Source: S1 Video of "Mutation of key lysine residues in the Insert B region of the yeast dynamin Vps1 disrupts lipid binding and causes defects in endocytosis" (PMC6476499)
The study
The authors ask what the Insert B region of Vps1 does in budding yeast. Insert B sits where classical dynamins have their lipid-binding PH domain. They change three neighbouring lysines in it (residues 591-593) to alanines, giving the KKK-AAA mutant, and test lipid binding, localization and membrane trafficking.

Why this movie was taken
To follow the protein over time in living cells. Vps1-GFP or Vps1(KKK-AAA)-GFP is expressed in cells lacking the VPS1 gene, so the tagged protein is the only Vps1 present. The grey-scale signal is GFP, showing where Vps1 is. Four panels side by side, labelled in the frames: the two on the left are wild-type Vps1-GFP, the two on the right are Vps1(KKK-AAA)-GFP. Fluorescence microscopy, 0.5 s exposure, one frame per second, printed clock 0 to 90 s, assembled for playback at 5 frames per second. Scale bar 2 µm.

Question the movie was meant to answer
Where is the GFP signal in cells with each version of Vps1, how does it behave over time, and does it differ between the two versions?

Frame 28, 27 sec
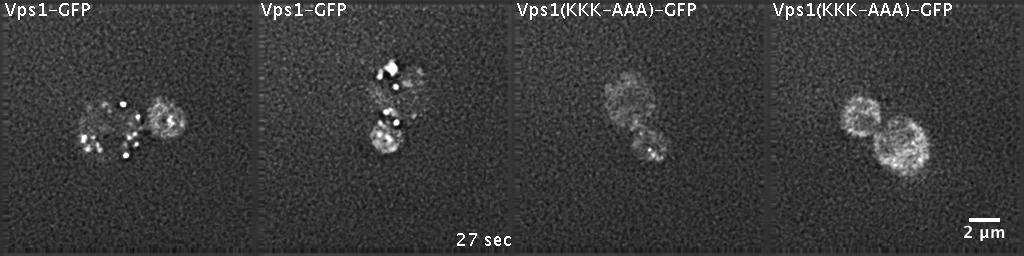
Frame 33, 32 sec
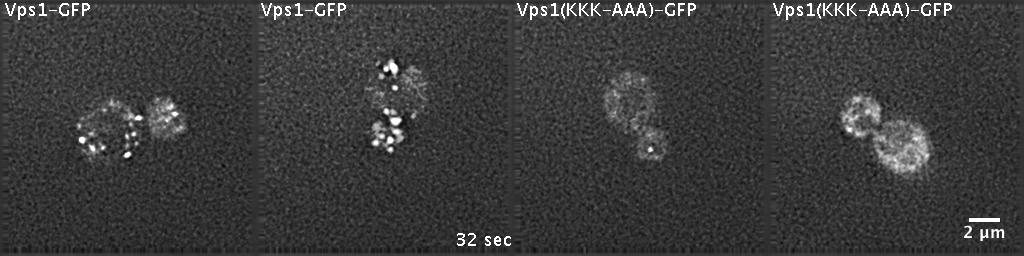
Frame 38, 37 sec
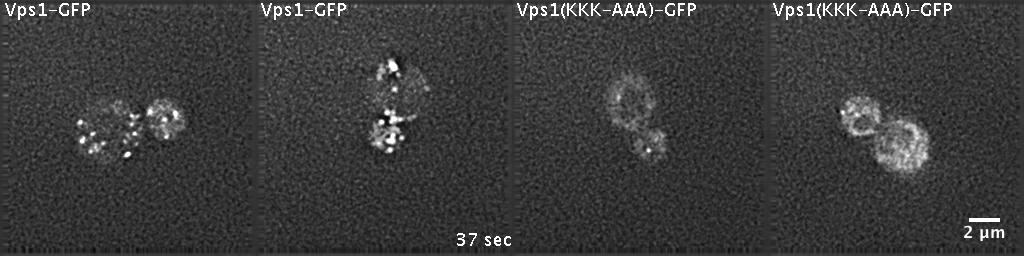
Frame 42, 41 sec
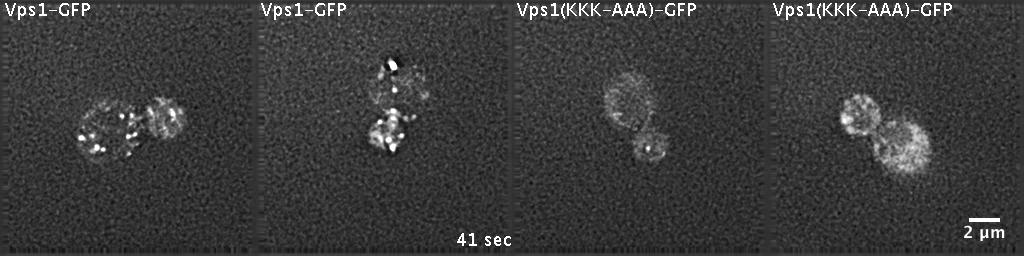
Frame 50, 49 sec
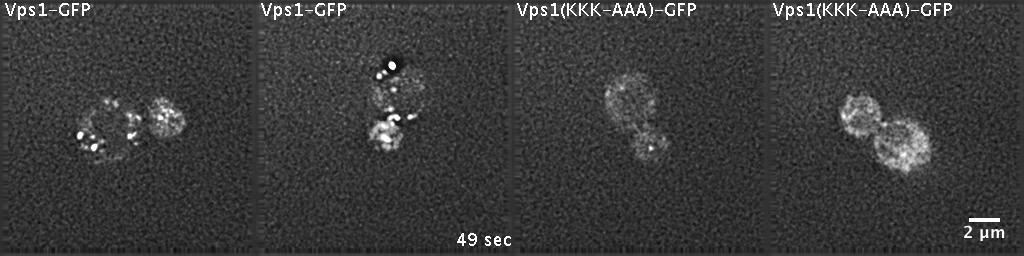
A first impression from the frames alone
A lobed wild-type cluster turns into one compact, very bright body. Frames: the cluster is irregular and multi-lobed at 0-27 s, opens into a hook at 30 s, sheds or loses side spots at 32-39 s, and is a smooth oval from 41 s to the end. The processing halo around it becomes a complete dark ring as this happens. Inference: such a halo usually scales with local peak contrast, so the core may have become more concentrated as it shrank, which would mean compaction or coalescence rather than only dispersal, the reading the notes favoured. The display is saturated there and the neighbours that filled the halo also left, so this is not settled. A refocusing body or a forming aggregate are alternatives.

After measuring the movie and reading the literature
Lobed Vps1 cluster becomes one bright spot
In one yeast cell a lobed bright cluster of the dynamin-like protein Vps1 lost its side lobes and much of its signal in view and became one small bright spot; an intense core was already there beforehand, and this movie cannot tell whether that core also packed tighter, merged with a neighbour or only came into sharper focus.

Vps1 is a yeast dynamin-like protein found largely at endosomes. In 1 of 2 wild-type cells, a lobed Vps1-GFP cluster at the mother pole away from the bud becomes one small bright body. No other movie exists to repeat it, and no z-stack, unsaturated time course or endosome marker is available, so its cause is untested.

The change itself is real. The largest bright object falls from a median 104 px (0-25 s) to 46 px (41-60 s). It opens as a hook at 30 s; a left lobe leaves and dims; a lower-right lobe separates, touches the core again and is gone by 41-42 s. An isolated neighbour and the bud stay equally sharp, bleaching is slight and no frames repeat.

Did the core become denser? The movie is saturated there, but the paper helps for one moment. Fig 3A is this cell at 15 s: 14 of 14 heat-map spots coincide with that frame. Its unsaturated map shows a compact focus in the top bin (maximum 712) beside two weaker ones. So an intense focus existed well before the body stood alone. A saturation-aware fit puts signal in view at 36,000-39,000 (4-20 s) and 13,800-15,400 (54-84 s), with no rise in fitted peak, though the fit under-reads bright cores. Loss of signal from view is the better supported part.

Several results resist a simple 'lobes left' story. The edge sharpens abruptly at 41 s, from 77 to 124 grey/px on the right. A synthetic cluster built from the late body plus left lobes keeps a steep, dark right edge, unlike the real one at 15 s; only broad added haze approaches it. Haze therefore also disappeared, or the core itself sharpened. The late body also lies nearer the third 15 s focus than the brightest one, and its edges are steeper than those of a bright bud spot. A late peak up to about 1.5 times the earlier one remains possible.

The dark ring cannot decide this: the images are deconvolved, and the intense 15 s core was dark only on its concave side.

I favour loss of neighbours and haze around an existing bright focus (about 0.5), over local z movement (0.22) or merging and compaction (0.2). The source paper reports assembly and disassembly in general. The nearest opened paper shows Vps1-GFP puncta on endosomes elongating and dividing. What remains new is one unrepeated, unexplained event.

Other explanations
- Local z movement or refocusing of the cluster, about 0.22. For: sudden sharpening on several sides at 41 s; haze loss needed by; no z-stack stated for this video. Against: isolated spot and bud do not refocus, so only the object itself could have moved.
- Coalescence or compaction, about 0.2. For: the lower-right lobe touches and vanishes as the edge sharpens; the late body lies between the mapped foci; lobe loss alone fails. Against: fitted signal in view falls by more than half with no rise in fitted peak.
- New aggregate, about 0.03. For: persists about 50 s; the eLife paper says direct C-terminal GFP interferes with Vps1 function. Against: an intense focus was already there at 15 s.
- Display or processing alone, about 0.05. For: deconvolution and saturation create the ring and hide the peak. Against: lobes visibly move and area falls over many frames.

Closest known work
Nearest: PMC8504969 (eLife 2021), opened: Vps1-GFP with mCherry-Vps21 every 1 s; puncta on endosomes elongate and divide. Same: Vps1-GFP structures separating within seconds. Differs: endosome marker, functional linker; no large cluster resolving to one body in the passages read.
- PMC13534707 (EMBO J 2026), opened: wild-type Vps1 as highly dynamic puncta; K42A as few abnormally large, stable clusters. Same: large persistent body. Differs: mutant; no lobed-to-compact change in the passages read.
- PMC6476499 (source), opened: general assembly and disassembly.
- PMC4760221, PMC4386032, not opened; search results only.
Left as new: one unrepeated lobed-to-compact event.

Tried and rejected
- Frame splicing, field-wide focus jump, strong bleaching: excluded.
- Single-Gaussian censored fit: it shows amplitude rising from 271 to 404, which would favour compaction. Rejected because it cannot describe a multi-lobed source and gave about 308 for a bud spot coloured near the top of the heat map.
- Multi-spot fit: kept for totals; gives peak 435 at 15 s, probably too low; its late totals include a fitted halo term.
- Halo depth as a concentration gauge: rejected; at 15 s the heat-map maximum is in the lobed cluster, yet only the concave side is dark.
- In-plane lobe loss as the sole cause of ring and edge change: failed.
- First frame match used a wrong scale range and found no match; corrected in a check.
- Searches on deconvolution halos and yeast endosome or TGN merging: nothing relevant.

